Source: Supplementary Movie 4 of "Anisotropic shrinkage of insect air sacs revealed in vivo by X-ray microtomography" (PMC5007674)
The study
The authors use fast synchrotron X-ray phase contrast microtomography to record the three-dimensional structure of the breathing system over time in one live adult bell cricket (Meloimorpha japonica), held in a ventilated plastic container in normal oxygen at room temperature.

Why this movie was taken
It is one of four views (0, 90, 180 and 270 degrees) of the same recording; this one is the 180 degree view. It is a single-panel 3D rendering of the air-filled tracheal structures of the head and prothorax, extracted from other tissues by pixel value. Yellow-orange is rendering colour, not a fluorescent marker; the blue-grey background is empty. The red arrow points to the air sac. One volume was acquired every 0.5 s; the movie covers 13 to 38 s of a 75 s recording, with 1 s of movie equal to 5 s of real time. Pictures are repeated (about 50 distinct in 120 frames). No clock or scale bar is printed.

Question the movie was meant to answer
Do the air sac and the surrounding tracheal tubes change shape or size during breathing, and if so where and when?

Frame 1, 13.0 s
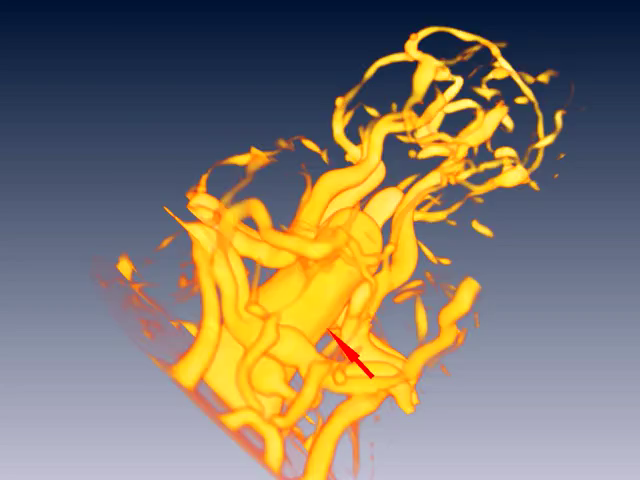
The cricket's breathing system carries air straight to its tissues, and here we see only that air: muscle, brain and cuticle are invisible. In insects generally, air enters through valved spiracles and runs down tracheae, epithelial tubes lined with cuticle, to fine tracheoles where oxygen diffuses into cells. Spiral cuticular ridges, the taenidia, stiffen tracheae against collapse, whereas air sacs have weak or sparse taenidia and yield easily. When body muscles, mainly abdominal, raise hemolymph pressure, a sac can be squeezed and then refill, acting as a bellows that adds bulk flow to diffusion.

Stout trunks run forward from the prothorax through the neck and divide into thinner, looping branches in the head, probably around the brain and eyes. The arrowed sac lies among the prothoracic trunks, much wider than any of them. It now holds plenty of air, with a broad, smooth, rounded outline, and the neighbouring trunks are open too. The isolated pieces in the head are probably tubes whose narrow connections escape detection.

One frame cannot place this state in a breathing cycle. The recording tests whether the sac empties and refills, and whether the tubes deform with it or hold their shape.

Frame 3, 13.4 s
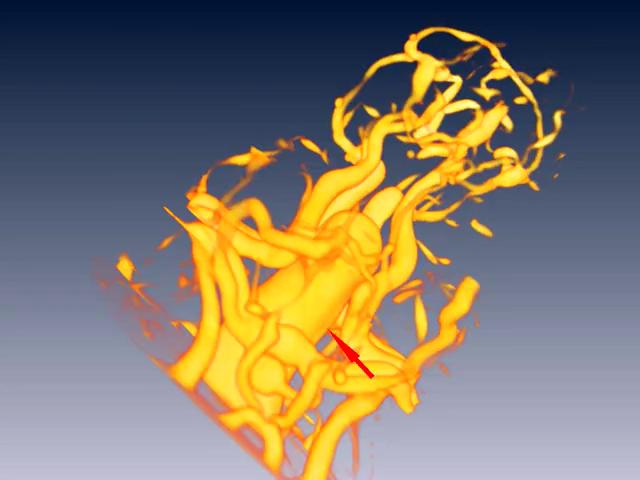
The head-side end of the air sac is probably beginning to be squeezed. Its rounded tip draws back slightly from the neck trunks in front of it, and the shading along its side begins to change, while the margin at the arrow, farther back, stays straight. The trunks through the neck and the fine loops in the head keep their width and bends, so this is not the head or neck shifting.

A sac wall with weak taenidia yields when the pressure outside it exceeds the air pressure inside, so either a rise in hemolymph pressure or a muscle pressing on the sac's front could dent it before the ridged tracheae respond. The abdomen, spiracles and muscles are all out of view, so the cause is a guess. Because volumes come every 0.5 s, this interval holds only one new measurement. The change is small, and a real squeeze should deepen in the next volume.

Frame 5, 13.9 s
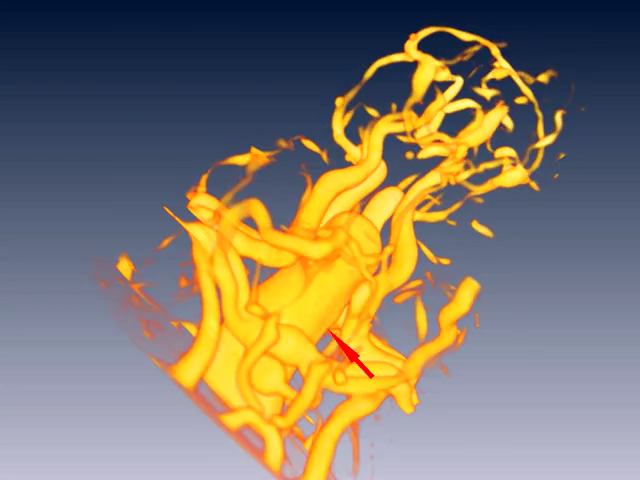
The head-side end of the air sac is being squeezed. Its rounded tip has drawn back further since 13.4 s, by about a twentieth of the sac's breadth since 13.0 s, and the surface beside the arrowed side is shaded as if slightly flattened. The sac still holds plenty of air, so this is a shallow, partial compression.

The rear of the sac does not take part: its margin at the arrow stays as straight and as far out as before. A uniform rise in hemolymph pressure acting on an evenly compliant sac should deform both ends, so the wall is probably unevenly stiff or supported, or something, perhaps a muscle, presses on the front alone.

The neck trunks and head branches keep their calibre and bends. They therefore resist whatever is denting the sac, as ridged tubes would be expected to, although the force reaching them is unknown. The images show air spaces and not gas flow, so where any displaced air goes cannot be seen.

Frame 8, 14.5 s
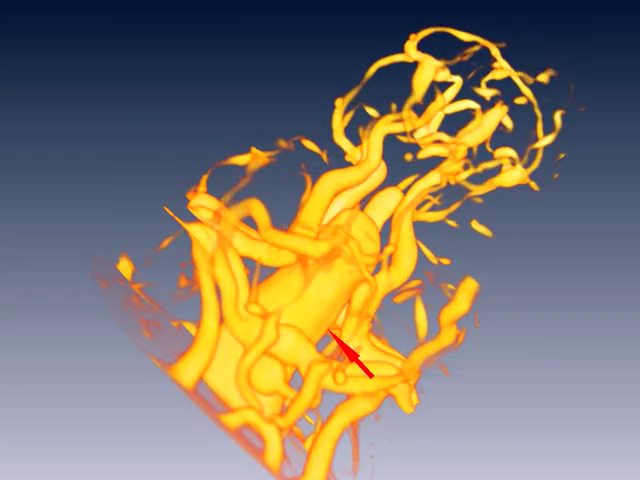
The squeeze on the head-side end of the air sac is releasing. The shading along its front part has mostly gone back toward its form at 13.0 s and the rounded tip has moved part of the way forward again. A narrow space has opened between the side of that end and the slender trunk crossing it, so the front wall or its neighbours have not fully resettled. This is why the surface there looks a little flatter and more creased.

Compression that peaks and largely reverses within about a second suggests a short pulse, perhaps a brief muscle contraction or pressure rise followed by elastic recoil or refilling of the thin wall. The rear margin at the arrow has stayed straight throughout, so the pulse was confined to the front of the sac.

The trunks beside the sac and the branches in the head keep their calibre. A neighbouring trunk may have shifted very slightly as the sac moved, but it has not narrowed.

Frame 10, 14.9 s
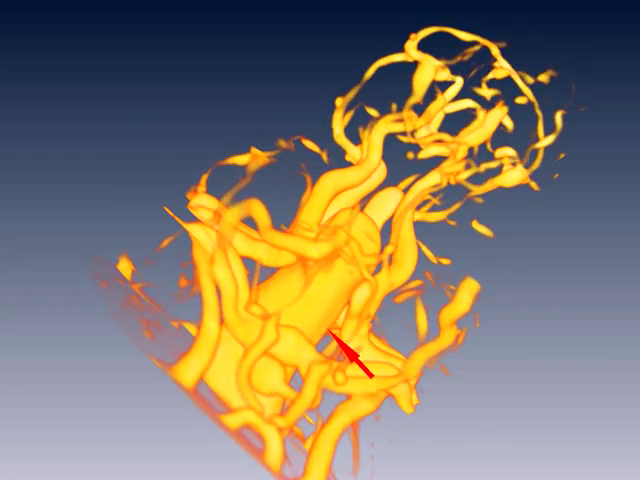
The brief squeeze on the air sac's head-side end is over. The shading along its front part is back to its level before the pulse, and the sac's body is broad and full. The rounded tip remains very slightly drawn back and the narrow space beside the crossing trunk is still open, so the front wall may not have returned quite to its starting form.

The whole event took about a second and a half, from the first sign at 13.4 s. Such a quick, shallow pulse would shift only a little air, and could be one stroke of a ventilatory rhythm, though one event cannot show a rhythm. The rear margin at the arrow is still straight and fully out, so the sac's two ends did not act together.

The neck trunks and head branches keep their calibre and position. The tracheae have now been seen through one squeeze of the sac without visibly narrowing, which fits stiffer walls, although the load on them is not known.

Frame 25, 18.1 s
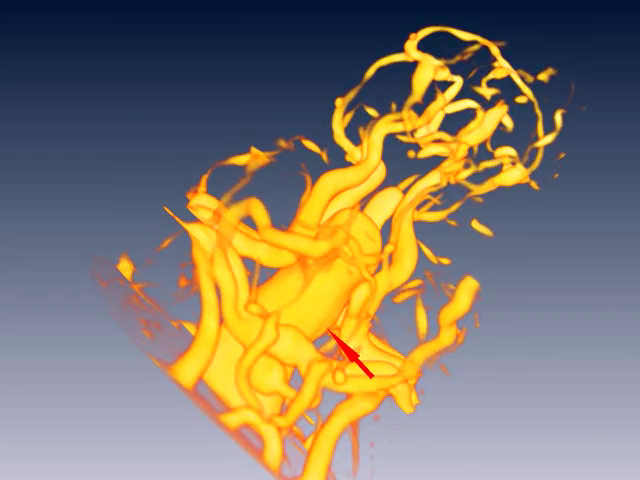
The rear part of the air sac is now being compressed along its arrowed side. From about 16 s the margin, straight until then, draws inward and bends into a curve, and by 18.1 s it lies nearly a tenth of the sac's breadth farther in, close to the deepest point so far. The inward movement takes about two seconds, through several successive volumes, so it is a gradual squeeze and not a sudden flip.

The head-side end, which was pulsed around 13.9 s, stays quiet. The sac can therefore be deformed at the rear without the front, as well as the reverse. One pressure change shared by the whole body cavity would not easily do this, so local muscles or local differences in wall stiffness are probably involved.

The slender strand bordering the rear margin is carried inward with the wall. The neck trunks and head branches keep their calibre and bends, so the sac yields where tubes do not.

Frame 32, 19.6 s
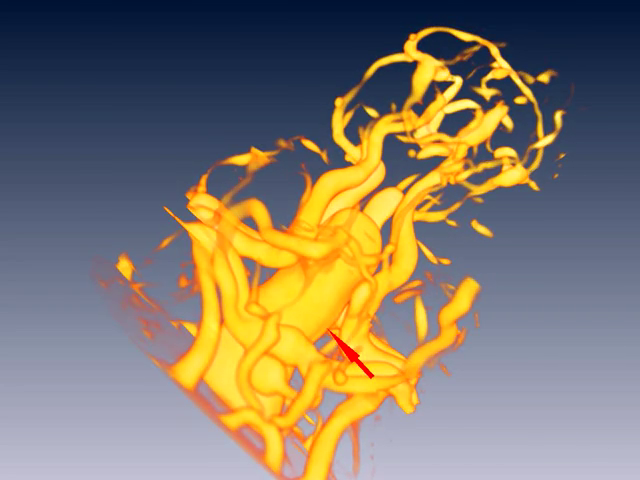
The rear of the air sac has held its squeeze and is now starting to refill. The arrowed margin stays drawn in through about 19.0 s, then by 19.6 s moves outward again, recovering roughly two-fifths of the distance it had come in. The compression was therefore a stroke with a hold of about a second or more, and the thin wall is now recoiling or being pushed out as air returns.

No step marks the change from holding to refilling, which suggests that the force on the wall is being let off gradually, perhaps by a relaxing muscle or slowly falling hemolymph pressure. The head-side end shows no pulse of its own during this stroke.

The neck trunks and fine head branches keep their calibre and bends, with only the small edge differences usual between volumes. The tubes therefore keep their width both while the sac's rear is compressed and while it expands.

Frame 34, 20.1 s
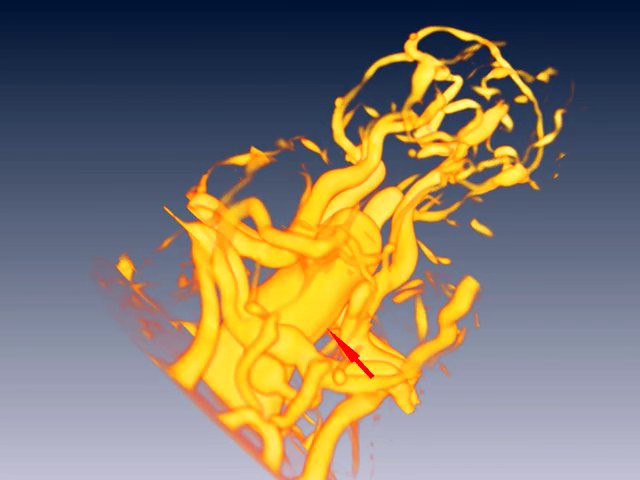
The rear of the air sac is still refilling. Its arrowed margin has moved a little farther outward since 19.6 s and is now past halfway back to the straighter form it had before the stroke. The recovery is steady over successive volumes, at about the pace of the inward movement, so compression and inflation are similar in speed here, unlike the abrupt pulse at the front.

A slow, even recovery would fit gradual relaxation of whatever presses on this side, with the wall's own elasticity or air pressure pushing it out. Faint small marks on the surface just behind the slender crossing trunk do not belong to this change, and are probably fine surface relief.

The head-side end is quiet. The neck trunks and the loops in the head keep their calibre and bends. Only the edges of a few fine branches differ slightly, probably because such thin tubes lie near the limit of air detection.

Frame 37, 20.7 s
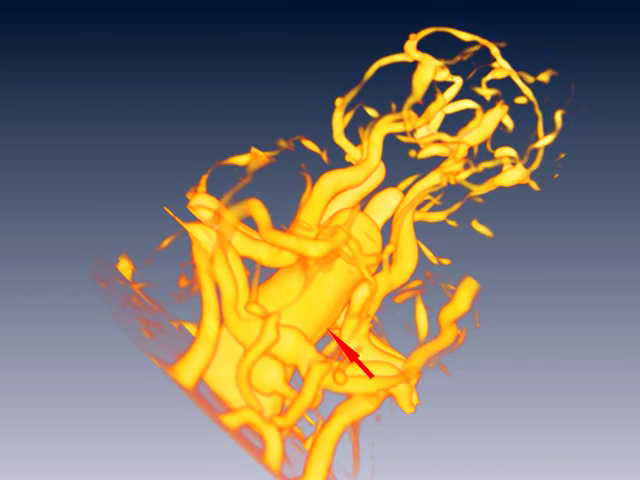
The rear of the air sac is almost fully re-expanded. Its arrowed margin has moved outward again since 20.1 s and is now close to the straight line it held before 16 s, so about five seconds cover a complete stroke: drawing in, a short hold and refilling. That is a slow movement for a small insect sac and suggests rhythmic pumping at low frequency, although a single cycle cannot establish it.

The head-side end has stayed still throughout this stroke, and the faint marks behind the slender crossing trunk have not changed, so they are surface relief and not dents. Part of the sac can evidently empty slightly and refill while the rest keeps its form.

The neck trunks and head loops hold their calibre and bends through the refilling as they did through the squeeze. Air drawn back into the rear of the sac is therefore too little to narrow the visible tubes, or reaches it from elsewhere.

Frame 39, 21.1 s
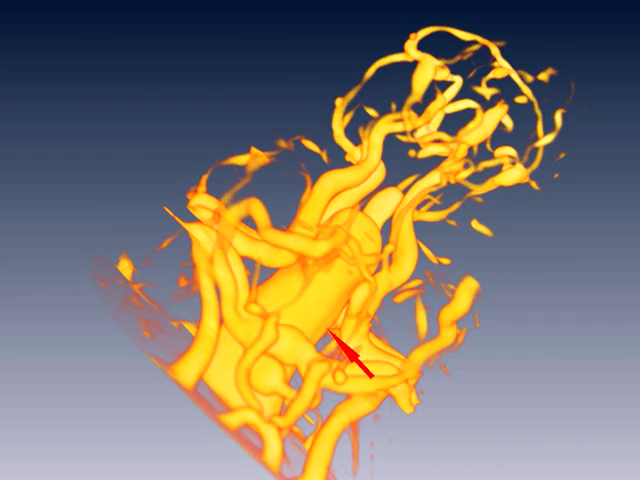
The air sac has returned to its expanded form. The arrowed margin is again nearly straight and barely moves in this half-second, so the rear stroke has run its course and the refilled wall is at or close to rest. The head-side end keeps its rounded bulge between the neck trunks, with no pulse.

The pressures across the wall are probably near balance again. Any pressure or muscle force that squeezed the rear has been released, which would fit an interval between strokes.

The tracheae in the head are just as steady. The looping branches and the swollen segments among them keep their width, and the isolated pieces keep their positions, with only slight edge differences of the kind seen between earlier volumes. These wider head segments did not visibly fill or empty as the sac's rear was compressed and refilled, so they are probably stiffer than the sac or receive too little air to show.

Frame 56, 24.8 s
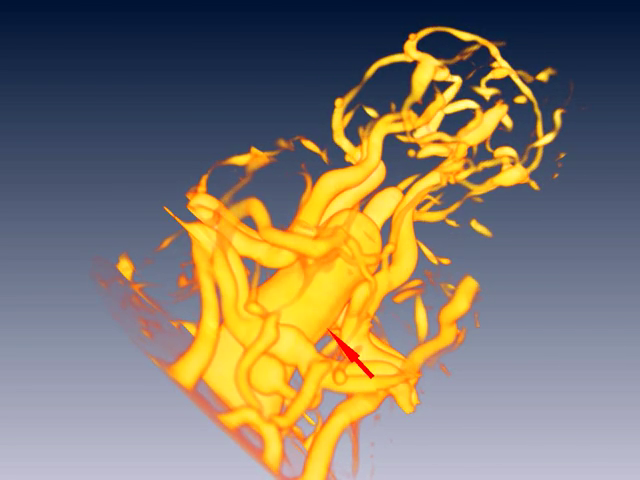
The air sac rests in its expanded form for about three seconds, then its head-side end probably begins a new squeeze. From 21.1 to 24.1 s the arrowed margin stays straight and fully out and the front end is still, so this is a real interval between strokes, sampled by six volumes. At 24.8 s the rounded tip draws back slightly and the space between it and the crossing trunk narrows, much as at the start of the pulse near 13.4 s. The rear margin may also have just begun to move inward.

Rest followed by renewed squeezing suggests repeated ventilation of the sac. In resting field crickets the abdomen usually pumps about once a second [PMC6863954], much faster than the strokes here. Such pumping, if present, would be barely resolved by volumes 0.5 s apart, and it may not reach this sac.

The neck trunks, head loops and swollen head segments hold their calibre, apart from the usual slight edge differences in the thinnest branches.

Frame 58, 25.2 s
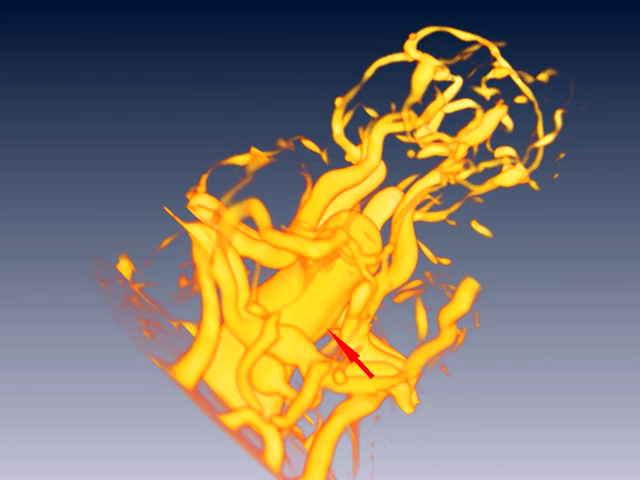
Both ends of the air sac are now being compressed. The head-side end is squeezed for a second time: its tip is drawn back and the shading just inside its arrowed side has changed as if the surface were dented, strongly compared with half a second before. At the same time the rear margin at the arrow is moving inward and has begun to curve.

The front squeeze at 13.9 s came while the rear was fully expanded, and this one comes as the rear begins its own stroke. The two ends can therefore be pressed separately or together, which argues against one rigidly shared cause. A local muscle at each end, or a wall of uneven stiffness loaded by several pressure sources, would fit, but neither is visible.

The neck trunks, head loops and swollen head segments keep their calibre and bends, so the tubes still show no narrowing even with both ends of the sac deformed.

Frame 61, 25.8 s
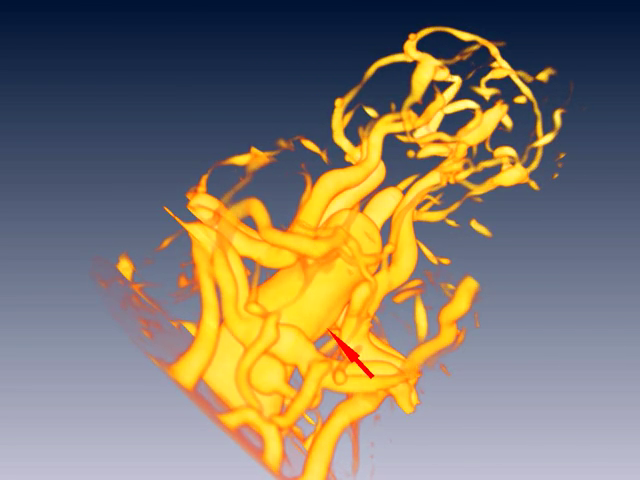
The air sac is still squeezed at the front while its rear is drawn farther in. Just inside the arrowed side, the changed shading marks where the front wall is dented, and the effect is nearly as strong as at 25.2 s. The margin at the arrow has moved inward again and is now clearly curved, a little over half of the way to its deepest position in the earlier stroke.

The front compression has now lasted two volumes, so like the first it is a brief pulse and not an error in a single volume. The rear movement is the slower of the two, building over successive volumes. Different speeds at the two ends suggest different drivers, perhaps a quick contraction at the front and a slowly rising load at the rear.

The head tracheae are steady: the loops, swollen segments and isolated pieces keep their calibre and relative positions, with only the usual edge differences in the finest branches. The changes at the sac are therefore not the forebody shifting.

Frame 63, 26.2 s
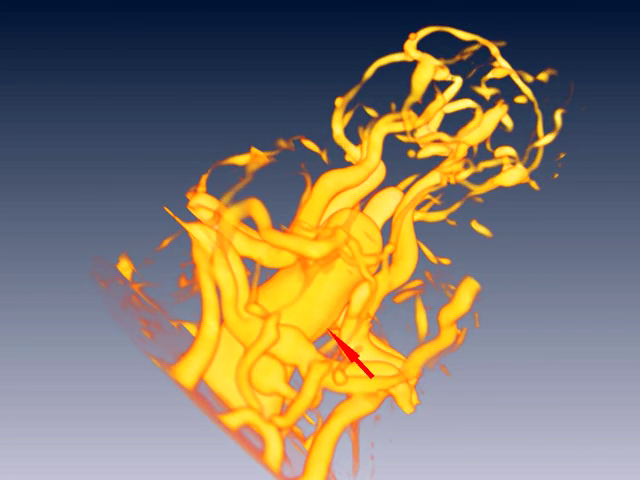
The head-side end of the air sac is released while its rear is still being drawn in. The shading that marked the dent inside the arrowed side has largely faded and the rounded tip has moved forward again, so the second front pulse, like the first, lasted only between one and two seconds. Meanwhile the margin at the arrow has moved farther inward.

The front recovering as the rear continues to compress shows plainly that the two ends do not share one time course. Air squeezed from the rear could help to push the front back out, since they are one connected space, but relaxation of a separate muscle at the front would look the same and the images do not show flow.

The neck trunks, head loops and swollen head segments keep their calibre and bends. The tracheae have therefore kept their form through a second front pulse as well as through the rear strokes.

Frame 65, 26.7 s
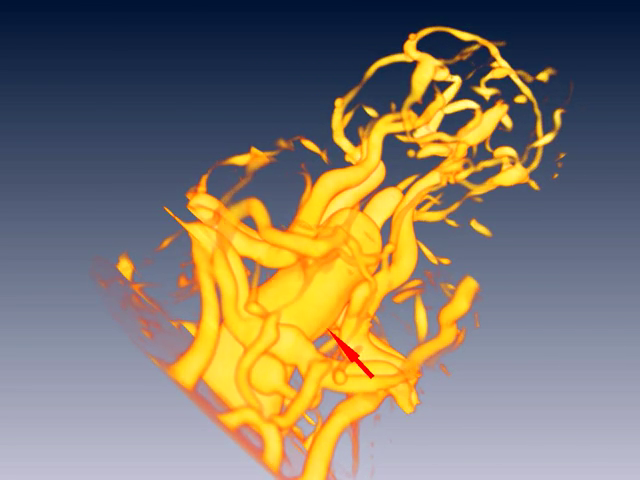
The rear of the air sac has reached about the full depth of its second compression. The arrowed margin is as far in and as curved as at 18.1 s, while the head-side end is almost fully recovered. The second stroke has reached the same depth over about two seconds, so the rear wall appears to be moved repeatedly through the same range.

The two deepest points lie some eight and a half seconds apart, which suggests a slow rhythm at the rear, although two cycles are few. The front pulses are separated by a longer interval, about eleven seconds.

At the base of the head, a short, slender air-filled piece beside a branch of a neck trunk looks slightly longer. It was already present earlier and its length varies from one volume to the next, so it is probably a tube near the limit of detection and not one that is filling. The larger branch beside it, the neck trunks and the head loops keep their calibre.

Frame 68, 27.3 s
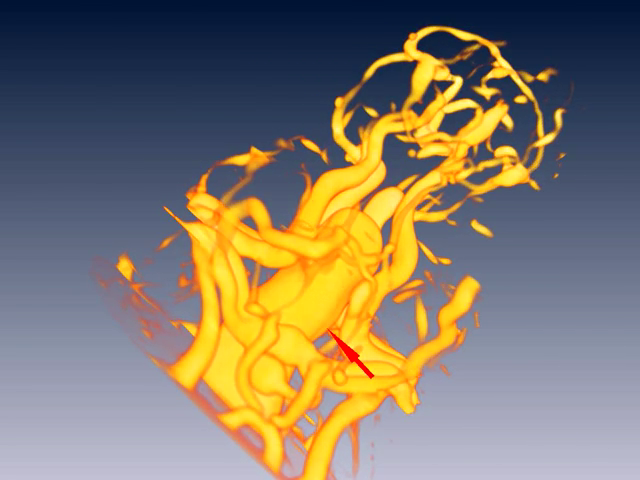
The rear of the air sac holds its compressed form. The arrowed margin stays as far in as at 26.7 s, with the same curve, and no new volume shows it moving deeper. The front end is at rest, with its rounded tip forward and its short crease unchanged, so that crease is lasting surface relief.

A hold at full depth was also seen at 18 to 19 s. It suggests that the load on the rear wall is kept up for a second or so before release, or that the wall comes up against a limit, such as a neighbouring tissue that stops it.

The neck trunks, head loops and swollen head segments keep their calibre and bends. The slender pieces beside the branch at the base of the head have slightly different edges, as they do from volume to volume, and that branch has not widened. The head tracheae therefore show no sign of taking up air from the compressed sac.

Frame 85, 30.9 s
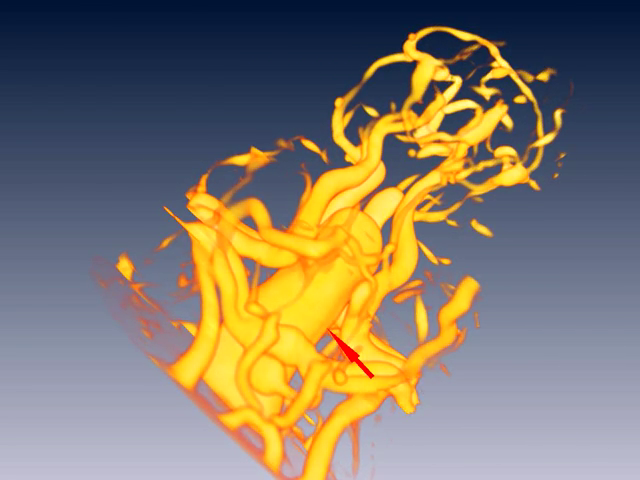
The rear of the air sac releases and refills for the second time. Its arrowed margin stays drawn in until about 28.4 s, then moves outward, most of the way within a second and a half, and is straight again from about 30 s to 30.9 s. The head-side end keeps its rounded form throughout, with no pulse, so the refilling is confined to the rear.

This repeats the stroke that ended near 21 s, with inward movement, a hold of a second or two and a return to the same straight form. A repeat with nearly the same depth and shape makes a slow ventilatory rhythm more likely than a single adjustment. The straight form is the fuller one, since the margin then lies farther out while the front is unchanged.

The neck trunks, head loops and swollen head segments keep their calibre and bends, as expected if the ridged tracheae are stiffer than the sac, though the pressure reaching them is unknown.

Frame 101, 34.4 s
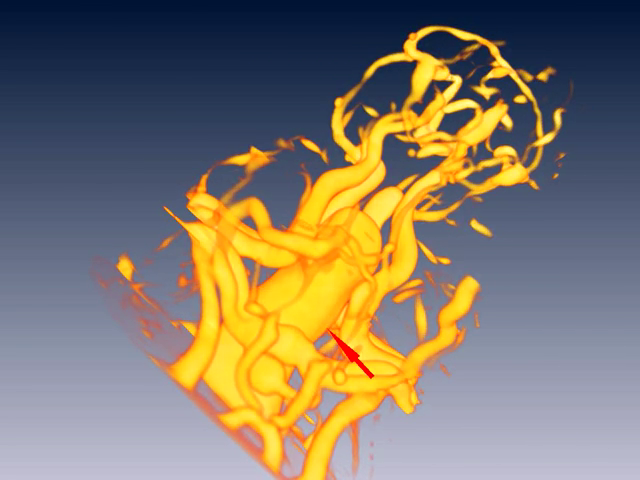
The rear of the air sac begins a third compression after a rest of about three seconds. Its arrowed margin stays straight and fully out until about 33 s, then draws inward over successive volumes and by 34.4 s has gone roughly two-thirds of the way to the depth of the earlier strokes. The movement is gradual, as in the previous two, and not a flip between two shapes.

The three inward movements pass their halfway points about 8.5 to 9 s apart, which now supports a slow and fairly regular rhythm at the rear. What sets the rate is unknown. A slow central rhythm acting on local muscles is one possibility, and slow changes in spiracle opening another.

The head-side end is still at rest. The neck trunks, head loops and swollen head segments keep their calibre, so the deformation is again confined to the sac, as expected if the tracheae are stiffer.

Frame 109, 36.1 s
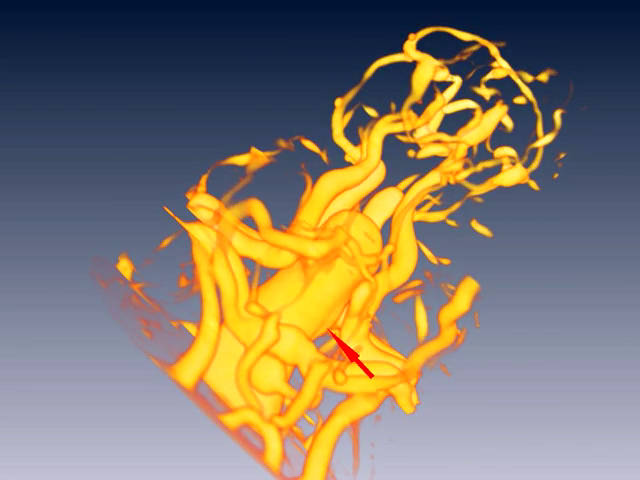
The rear of the air sac reaches full compression, and by 36.1 s the head-side end is squeezed for the third time. The arrowed margin continues inward to about 35.4 s and stays there. Then the shading just inside the front part of that side changes as it did at 25.2 s and the tip draws back slightly, so both ends are now compressed together.

This front pulse comes about eleven seconds after the second, which itself came about eleven seconds after the first. The front therefore appears to have its own rhythm, slower than the rear's 8.5 to 9 s. At 13.9 s the front was squeezed with the rear fully out, at 25.2 s with the rear starting in, and now with the rear fully in, so the pulses are not locked to one stage of the rear stroke.

The neck trunks, head loops and swollen head segments keep their calibre and bends, with only the usual edge differences in the finest branches.

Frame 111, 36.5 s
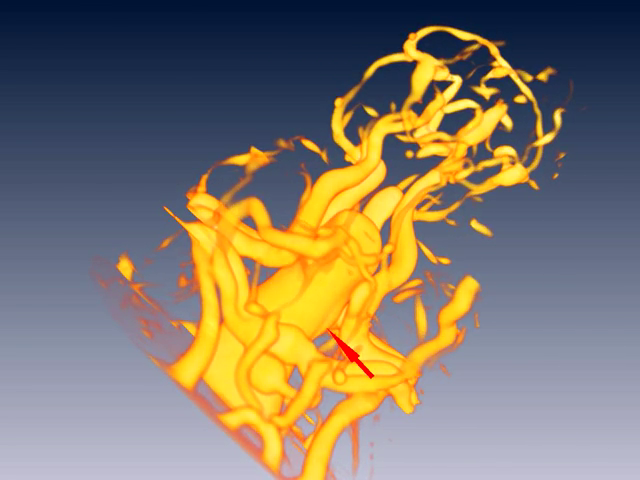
The air sac is at the height of its combined squeeze. Inside the front part of the arrowed side the dent is marked by a clear band of changed shading running along the sac, the head-side tip is drawn back, and the rear margin lies as far in as at any time so far. The sac nevertheless holds most of its air, so even with both ends compressed this is shallow pumping and not collapse.

With both ends pressed at once, the sac should displace more air than in any earlier stroke. That air could move along connected tracheae or toward an open spiracle, but neither flow nor spiracles are visible.

The neck trunks, head loops and swollen head segments keep their calibre and bends, and the isolated slender pieces stay in place with only faint edge differences. The head tracheae therefore show no visible widening even now, so either they are too stiff or the air goes elsewhere.

